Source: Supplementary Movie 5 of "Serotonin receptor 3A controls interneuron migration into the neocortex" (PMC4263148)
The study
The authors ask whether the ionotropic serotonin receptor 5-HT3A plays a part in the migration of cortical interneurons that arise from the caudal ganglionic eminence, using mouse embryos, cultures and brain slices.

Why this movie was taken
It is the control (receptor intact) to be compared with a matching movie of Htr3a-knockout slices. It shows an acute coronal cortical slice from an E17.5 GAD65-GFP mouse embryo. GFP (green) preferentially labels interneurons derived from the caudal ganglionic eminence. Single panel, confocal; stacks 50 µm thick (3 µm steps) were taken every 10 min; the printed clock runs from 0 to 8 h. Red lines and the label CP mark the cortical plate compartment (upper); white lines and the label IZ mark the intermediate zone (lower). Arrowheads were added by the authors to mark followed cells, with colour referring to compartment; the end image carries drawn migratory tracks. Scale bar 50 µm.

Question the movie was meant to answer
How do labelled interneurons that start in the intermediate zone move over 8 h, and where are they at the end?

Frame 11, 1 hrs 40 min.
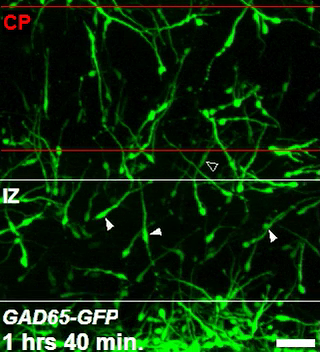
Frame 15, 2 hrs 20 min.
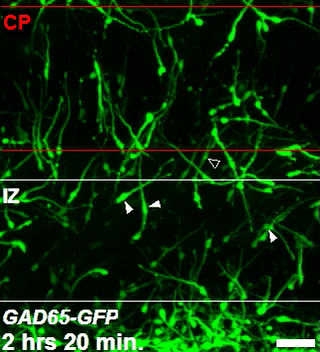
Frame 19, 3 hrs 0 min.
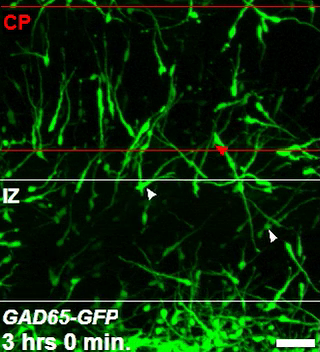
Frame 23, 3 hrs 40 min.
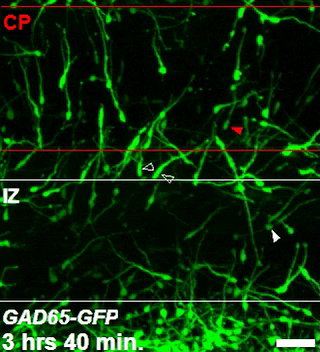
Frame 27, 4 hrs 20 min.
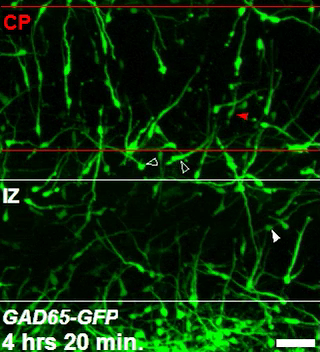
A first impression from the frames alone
One interneuron probably leaves the plate and migrates inward for about six hours. Seen: a bright plate cell descends behind a deep-pointing process. Later a soma appears just below the plate on a similar process and sinks through the upper intermediate zone until the end. The crossing is hidden by other cells, so single identity is inferred. If it is one cell, it covers over 200 µm inward, against the expected direction and about as fast as the outward cells. A minority of inward-moving plate interneurons is known from other slices (PMC1950908). The sustained exit at E17.5, when invasion is expected, is the notable part.

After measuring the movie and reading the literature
A young interneuron probably migrates out of cortex
In one slice of embryonic mouse cortex, a labelled interneuron descends through the cortical plate and a similar cell then emerges below and sinks on, probably one cell going against the main flow for about six hours, a minority behaviour already described by others.

What cannot be shown comes first. The cell is hidden among crossing cells for about 40 min (frames 31-35), and only the optical sections could prove that the cell below is the cell from above. My substitute, least-cost linking across the gap, ended in a tie: pair by pair it prefers the plate cell (-622 against -604), all cells together it prefers a swap by 6 in about 2190, and it failed to link the author-followed cell to its known end. The automatic peak also jumped to a neighbour there. So the single transit is probable, not shown.

What is seen is clear. A bright interneuron in the left third of the control slice moves down the plate behind a process pointing to the ventricle: y about 46 px at frame 11, 130 at frame 24, a 50-min rest, then 143 at frame 30. A similar soma stands free just below the plate border at frame 36, on a deep process already visible from frame 25, and sinks to y about 228 by frame 49. The legs measure about 135 and 93 µm. If they are one cell, it travels about 250 µm in 6.3 h, about 40 µm/h, pauses included; three outward cells drawn by the authors make 38-43 µm/h in straight line. Drift is excluded.

I put one identity at about 80%. Timing, direction and the lasting process favour it. A swap would ask two cells to reverse in opposite senses at one place. Brightness helps weakly and area not at all.

The count is one probable exit in one of two slice movies, without a denominator. The knockout movie gave a partial reversal within the intermediate zone and no full exit; my automatic count failed its control.

The source paper follows only cells that start in the intermediate zone; Figure 4a draws no track starting in the plate. Its Methods exclude cells 'going back into the IZ', so return was recognised. The nearest paper opened, PMC1950908, already reports 13.7% of plate interneurons moving toward the ventricle, some past the plate. The same laboratory later plotted compartment switching in the same line at the same age.

This is therefore one probable, well-visible example of a known minority behaviour. Cause, receptor involvement, frequency and occurrence in the intact brain are untested.

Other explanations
1. Identity swap: the plate cell stops or turns back in the knot, and one of the lower-left intermediate-zone cells (y about 160-175, f24-f32) reverses and sinks. About 18%. For: linking costs tie, and bright areas match. Against: it needs an opposite reversal by two cells at one place, with a thick downward process already in place. Even so, leg 1 and leg 2 would each be inward movement. 
2. Drift, swelling or focus: about 1%. Flat registration; other cells move outward through the same spot. 
3. Slicing effect as the cause: cannot be excluded, perhaps 15%; untested here. The Methods discard the first 90 min for settling; whether the printed clock includes them is not known. 
4. Not a caudal-eminence interneuron: open; the line labels them preferentially.

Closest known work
Nearest: PMC1950908 (opened): embryonic mouse slices, Dlx5/6-labelled interneurons; 13.7±2.8% in the cortical plate and 20.6±4.0% in the IZ move toward the ventricle, and interneurons migrate 'radially inwards past the cortical plate towards the ventricular zone'. Same behaviour; differs in label and in not singling out late caudal-eminence cells. 
PMC5068808 (opened): same laboratory, same GAD65-GFP line, E17.5 slices, 8 h; 437 control cells assigned to MZ, CP or IZ and the fraction switching compartment plotted. The text does not give the CP-to-IZ fraction and I could not view those panels. 
PMC3236753 (opened): neonatal marginal-zone imaging; reviews ventricle-directed and inward radial migration (cites Nadarajah 2002, Ang 2003, Hevner 2004; not opened). 
PMC5167520, PMC11412908 (passages): no plate exit in the passages read. 
Left as new: only one probable example of a long plate exit in a GAD65-GFP slice at E17.5.

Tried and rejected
Least-cost linking across the knot: a tie, and its positive control failed, so it counts neither way. Automatic counts of crossings: missed known outward tracks. Area and intensity as identity: area does not discriminate, intensity only weakly. A denominator of plate cells at risk: the projected plate was inspected at 30-min steps but cells overlap too much for a count I would trust. Other candidate exits: x154-176 f10-f25 is a process or trailing end drawn down to a soma group; x110-132 f30-f49 has an unclear crossing; neither counted. Knockout reversal stays within the IZ. Polarity reversal beneath the marginal zone at f9-f10: suggestive, but another cell overlaps.

